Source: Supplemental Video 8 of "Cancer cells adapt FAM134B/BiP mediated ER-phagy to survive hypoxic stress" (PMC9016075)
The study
The authors expose MCF-7 human breast cancer cells to hypoxia, either chemically with cobalt chloride (CoCl2, 500 µM) or in 1% oxygen, and examine ER stress and ER-phagy, the delivery of pieces of ER into autophagosomes. They also test vitexin (20 µM), a plant flavone glucoside.

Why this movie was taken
It belongs to the live imaging of vitexin-treated cells (Videos 8 and 9). MCF-7 cells were transfected with mCherry-ER-3 (calreticulin-KDEL; red, the ER) and GFP-WIPI-1 (green, used as an autophagosome marker). Single panel, Leica SP8 confocal or THUNDER microscope. The caption does not say whether this video is vitexin alone or vitexin with CoCl2. The methods give one image every 20 min over 24 h, but the file has only 26 frames, so the real time per frame is uncertain. No clock or scale bar is visible in the frames supplied.

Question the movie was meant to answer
In cells treated with vitexin, how do the ER and WIPI-1 signals and the cells themselves behave over time?

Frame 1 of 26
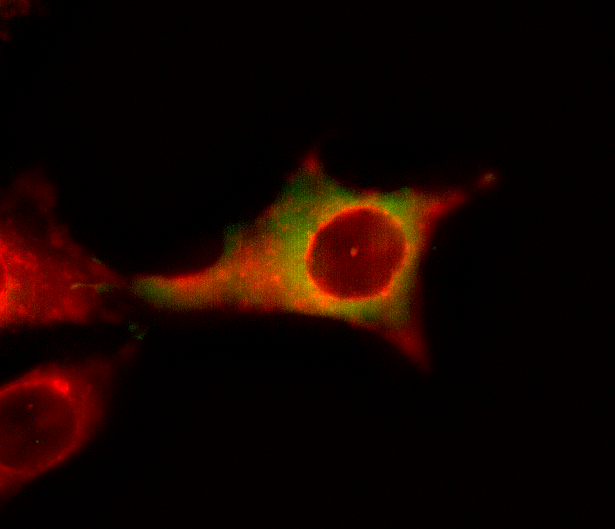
These MCF-7 cells carry a reporter for each side of ER-phagy, the cargo and the machinery that wraps it. mCherry-ER-3 sits in the ER lumen, which is continuous with the nuclear envelope and is where secretory and membrane proteins fold. WIPI-1 is a cytosolic protein that binds PI3P on forming autophagosomes and helps recruit the machinery that lipidates LC3. In other work, it is mostly diffuse at low autophagy and gathers into puncta when autophagosomes form; ER-phagy receptors then link ER fragments to those membranes. The movie asks whether vitexin-treated cells keep their ER and shape or shift toward ER capture, stress or death.

At the start, the central cell looks viable: it is spread, with tapering processes, one reaching toward a neighbour, and a smooth, oval nucleus. Its ER forms a continuous nuclear rim and fills the cytoplasm, with some denser patches toward that process. WIPI-1 is mainly diffuse around the nucleus, without distinct puncta, so there is little sign of abundant autophagosomes, though blur could hide small ones. Overlap with ER here probably reflects shared cytoplasm rather than engulfment. The small intranuclear spot may be an envelope infolding. The neighbours show ER but little WIPI-1, probably from unequal transfection, so the central cell is the informative one.

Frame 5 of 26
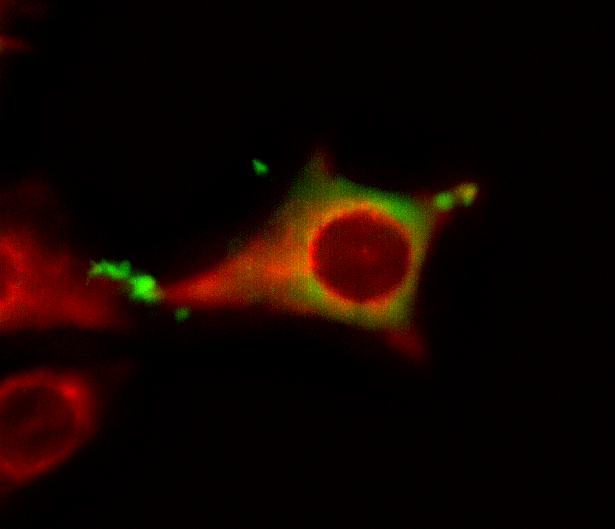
The central cell begins to draw in its processes while its core stays intact. The process toward the neighbour thins and its tip pulls back, taking most of the diffuse WIPI-1 out of that end, and the opposite process shortens slightly. This probably reflects weaker adhesion or actomyosin contraction, which occurs in ordinary migration as well as in stress. The ER still forms an unbroken nuclear envelope around an oval nucleus of unchanged size, with no sign of death.

Bright, irregular WIPI-1-rich material builds up at both process tips, step by step, from thin wisps already present at the start. It is unlikely to be a burst of autophagosomes: the masses are several micrometres across by comparison with the nucleus and sit at the cell's ends rather than around its nucleus. They are probably ruffles or small protrusions of the central cell, full of WIPI-1-bearing cytoplasm; the one on the opposite process coincides with an ER-marked bead at its tip. In another movie of the same paper, similar masses come and go at the edges of WIPI-1-expressing cells. A third one, in cell-free space beside the upper process, shows no visible link to the cell, so a shed fragment or debris remains possible there. Slight defocus smooths the ER's texture. Inside the cell WIPI-1 remains diffuse, without lasting puncta, so ER capture is not evident.

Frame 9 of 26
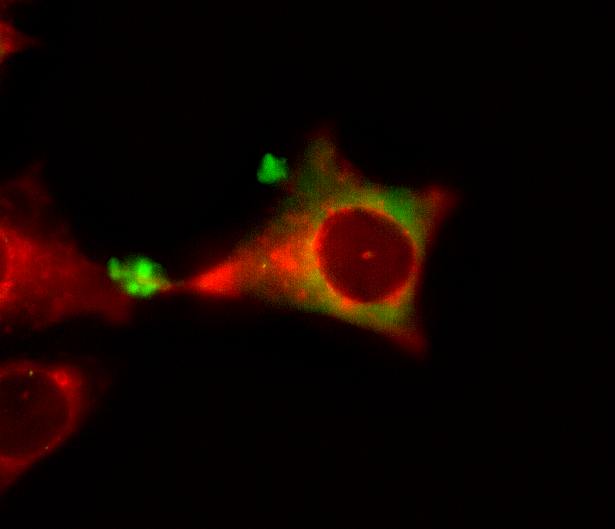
The central cell keeps its multipolar shape and intact nucleus, so the earlier retraction has not led to rounding or death. Its process toward the neighbour now tapers to a thin strand, with ER concentrated in the wedge behind it, probably because the narrow tip has little room for ER.

The bright WIPI-1-rich masses keep changing shape, as ruffling membrane would. The one between the cells gathers from an irregular sheet into a compact cluster around the strand, and an ER-marked thread of the central cell runs into it, so it probably belongs to that cell's tip. The one on the opposite process merges back and is gone within a single step, while the process itself shortens only a little. The one beside the upper process enlarges several-fold without showing a link to the cell, so for that one a shed fragment or aggregate is still possible. None of the three resembles autophagosomes in size or place.

By the last step, the ER resolves into dense patches, and a patch beside the lower neighbour's nucleus appears as a small ring. That could be an ER whorl or ER around a vacuole, but the patch was already there, and all the cells sharpen together at this step, so better focus reveals its form. A few tiny WIPI-1 specks also appear; they are too sparse and brief to establish ER-phagy, and diffuse WIPI-1 still predominates.

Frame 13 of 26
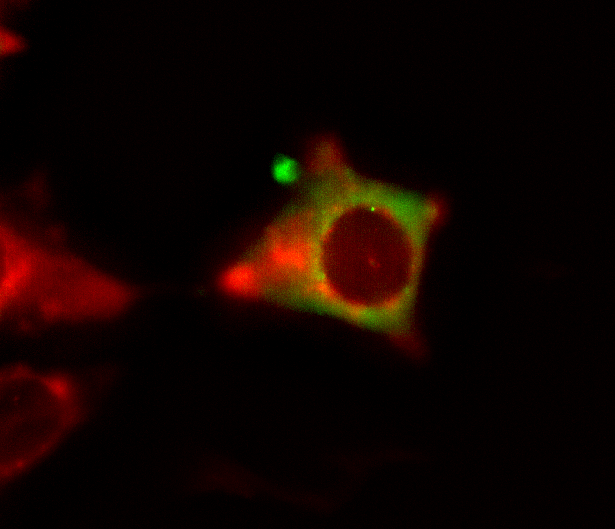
The central cell now withdraws its process from the neighbour, and the wedge collapses into a blunt end packed with ER. Contraction or loss of adhesion probably pulls the ER back with the process, concentrating it there rather than making more. The ER-marked thread that already joined the two cells is stretched thinner as they separate and still spans the gap at the last step, as a tether or retraction fibre would. The neighbour's edge is drawn to a point where the thread begins, which suggests the thread is under tension.

The WIPI-1-rich mass between the cells travels with the retreating tip, compacts, dims and is gone by the last step. This fits a ruffle that collapses and is taken back into its own process, though release or loss of focus is possible.

One small WIPI-1 punctum sits beside the nuclear envelope for two steps, then disappears as another appears across the nucleus. These are better candidates for autophagosome formation sites, but one or two cannot show ER capture. WIPI-1 stays mostly diffuse and the nucleus intact, with little change in its area and no fragmentation or other clear sign of death.

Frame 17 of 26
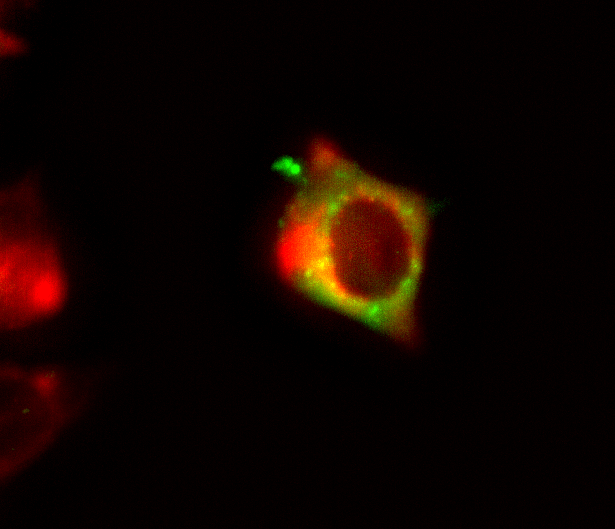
The central cell now changes its WIPI-1 distribution: over the last three steps puncta and larger patches appear around the nucleus and along the retracting side, within a diffuse pool that persists and brightens. WIPI-1 may be gathering on PI3P-rich membranes, where autophagosomes form. Some puncta lie against or overlap ER, but that alone does not show ER inside them. Sharper focus does not readily explain their appearance, since the neighbours grow blurrier over the same steps, but a thicker cell could bring more of them into view. Aggregates or autofluorescent vesicles could contribute, since specks also appear over the lower neighbour, which shows little WIPI-1.

Meanwhile the cell finishes withdrawing its process, packing that ER into a broad mound beside the nucleus. The facing neighbour retracts too, and the thin thread detaches from the central cell, shortens toward the neighbour and disappears, as a broken tether recoiling would. Loss of adhesion or contraction in both cells probably drives this. The central nucleus narrows but stays intact, and other corners remain extended, so death is not evident. The bright mass beside the upper process splits into lobes and reaches the cell's edge, which now makes a ruffle of this cell more likely than a separate aggregate.

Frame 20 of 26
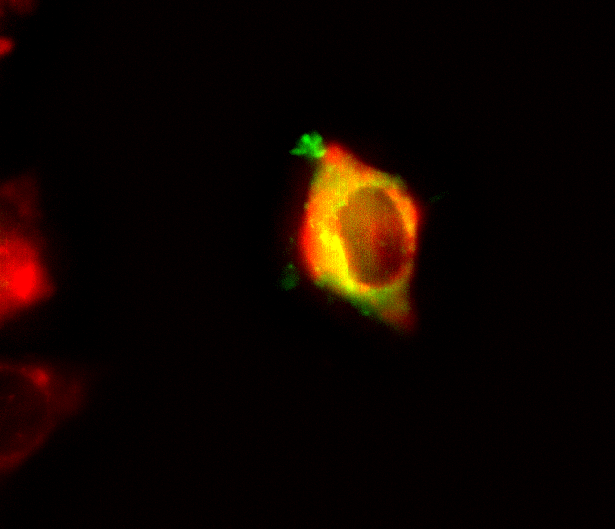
The central cell keeps contracting into a smaller, probably thicker body, and its WIPI-1 and ER now crowd together beside the nucleus. The ER mound left by the withdrawn process moves inward, and the nucleus flattens on that side: its short axis drops by nearly a fifth while its length holds, probably under pressure from the packed cytoplasm. WIPI-1 puncta stay visible around the nucleus, but beside the mound they merge into a continuous bright band overlapping ER. This could be clustered autophagosomes in an ER-rich region, but a thicker cell would also superimpose the two signals, so the overlap does not show ER capture. WIPI-1 haze over the nucleus, strongest on the flattened side, fits cytoplasm lying above it better than nuclear entry, though leakage is possible.

The edge becomes active as the body shrinks. The bright mass at the upper corner is now continuous with the cell and changes from branched to lobed, a small WIPI-1-rich patch appears outside the ER mound, and a faint spike lies off the opposite corner. These look like ruffles and fine protrusions. The specks over the lower neighbour shift and vanish, favouring debris or mobile vesicles, and the facing neighbour retracts further. The central nucleus remains unfragmented and two corners stay drawn out, so this is shrinkage without clear death.

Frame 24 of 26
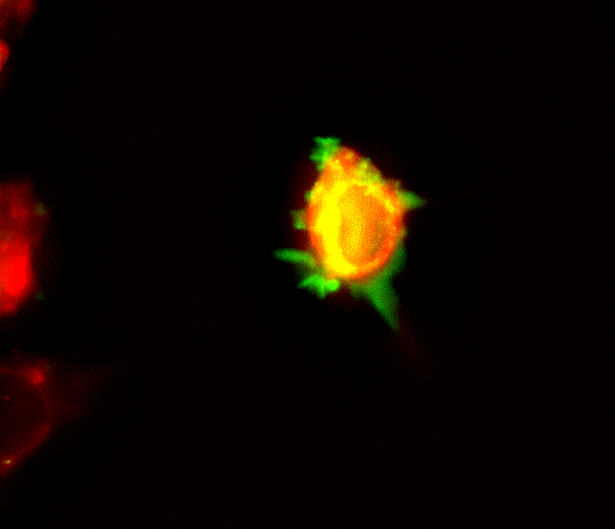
The central cell rounds up into a compact body while its edge puts out more and larger thin, ER-poor protrusions filled with diffuse WIPI-1. They appear on several sides, changing from ruffled to finger-like between steps, which suggests live actin-driven ruffling, though some could be remnants of retraction. The ER withdraws from the lower process, leaving mostly WIPI-1 there and a faint trailing strand. The upper-corner mass behaves like these protrusions, staying attached and reshaping, which supports reading it as a ruffle.

ER and WIPI-1 signals rise together over the nucleus as its visible outline shrinks by about a third. Cytoplasm stacked above it in a thicker cell explains this better than leakage. The nuclear outline can still be followed in the WIPI-1 signal, but from the middle of this interval the ER signal over the nucleus is saturated, so the envelope itself can no longer be judged. WIPI-1 patches gather at the upper nuclear side and along the surface, but the perinuclear band is now too bright to separate autophagosomes from crowding, so ER capture remains unproven. WIPI-1 summed over the cell rises by roughly a third, which could mean more protein or simply more of the cell within the imaged depth. The facing neighbour's edge also retracts and blunts. Rounding suggests weakening adhesion and perhaps stress, but the active edge and unfragmented nucleus argue against completed death.

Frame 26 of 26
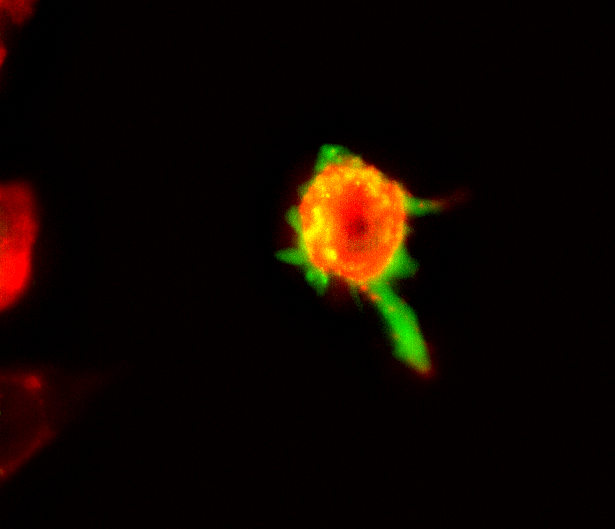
The rounded central cell now pushes its lower process outward again, so it is still remodelling its edge rather than lying inert. WIPI-1-rich cytoplasm fills the process, which advances along the faint ER-marker strand by more than half the starting nuclear diameter and broadens into a lobe at the last step. Actin assembly or pressure-driven flow probably drives this, with the strand perhaps acting as an adhesive track. Small ER-marker spots line the lobe and a dimmer ER patch lies at its tip, and the thin process on the neighbouring corner also carries ER marker; they could be beaded tubules, ER fragments or vesicles, but no WIPI-1 puncta clearly enclose them.

Around the nucleus, the WIPI-1 band breaks into patches and its central haze clears sharply at the last step, leaving a WIPI-1-poor centre. That fits a plane that again passes through an intact nuclear compartment, but the ER signal there is saturated, so the rim cannot be judged. The neighbours keep the same sharpness, so a change in this cell's height or shape is more likely than a shift of the whole focus; without a DNA marker, mitotic rounding or nuclear damage remains possible. The facing neighbour's edge becomes smoother and more compact. The movie ends with marked rounding and WIPI-1 redistribution, but neither ER-phagy nor death is proven.

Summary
In autophagy, WIPI-1 binds PI3P where autophagosomes form, and in ER-phagy, receptors link ER fragments to those membranes. Here the doubly labelled MCF-7 cell starts spread, with diffuse WIPI-1, ER reaching into its processes and a smooth oval nucleus (frame 1). Over frames 5–17 it withdraws the process facing its neighbour, packing that ER into a mound beside the nucleus, while WIPI-1-rich masses, probably ruffles, come and go at its tips. WIPI-1 puncta and patches appear within the diffuse pool by frames 15–17 and partly merge into a band over crowded ER by frame 20, as the nucleus flattens. By frame 24 the cell has rounded to about half its starting area, yet it extends WIPI-1-rich protrusions, and one lengthens at the end. Weakened adhesion and contraction probably drive the shape change. The facing neighbour retracts too, while the lower one changes shape less and its ER signal dims. Frame 26 is about 8 h after frame 1 at 20 min per frame, or about 24 h if the frames span the whole experiment.

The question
The movie answers partly. It clearly shows the doubly labelled cell going from spread to round, with its ER drawn from the processes into a compact mass (frames 1, 9, 17, 20 and 26). WIPI-1 changes from diffuse to diffuse with perinuclear puncta (frame 17), then to a band and patches in a thicker cell (frames 20–26). The puncta could mark autophagosome formation, but overlap in a rounding cell cannot show ER capture. The active edge argues against completed death, but ER saturation hides the nuclear rim from frame 23. The labelled cell in the companion vitexin movie (Video 9) also contracts into a compact body as WIPI-1 brightens, though without such large protrusions; doubly labelled cells in Videos 5 and 6 stay spread. With one cell per vitexin movie, no confirmed untreated control, uncertain CoCl2 exposure and possible effects of imaging light, this cannot be attributed to vitexin.

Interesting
1. WIPI-1-marked cytoplasm fills protrusions that hold little ER (frame 26). The earlier bright masses (frames 3–20) are probably similar ruffles: one travels with the retreating tip, one becomes continuous with the cell, and similar masses flicker at the edges of labelled cells in Video 5. WIPI-1 has been reported at the plasma membrane (PMC3543385), so it may bind membrane there or simply mark cytosol. I am fairly sure of the late protrusions, moderately sure of the masses. Test: image a membrane dye, F-actin, free fluorescent protein and a WIPI-1 mutant that cannot bind PI3P.

2. The retracting process packs ER against the nucleus, which narrows and flattens (frames 17–20). Crowding may deform the nucleus and imitate ER–WIPI-1 colocalization. Confidence is moderate. Test: 3D imaging, myosin inhibition, and an ER-phagy flux reporter with lysosomal inhibition.

3. The central nucleus holds an ER-marker spot at a similar place from frame 1 to about frame 18, with a faint WIPI-1 spot in it in several frames, and the lower neighbour has an ER spot too. These are probably envelope infoldings; those of both nuclear membranes hold a core of cytoplasm and may serve local calcium signalling (PMC9243388). Their function here is a guess. Test: z-stacks with lamin and DNA markers, or electron microscopy.

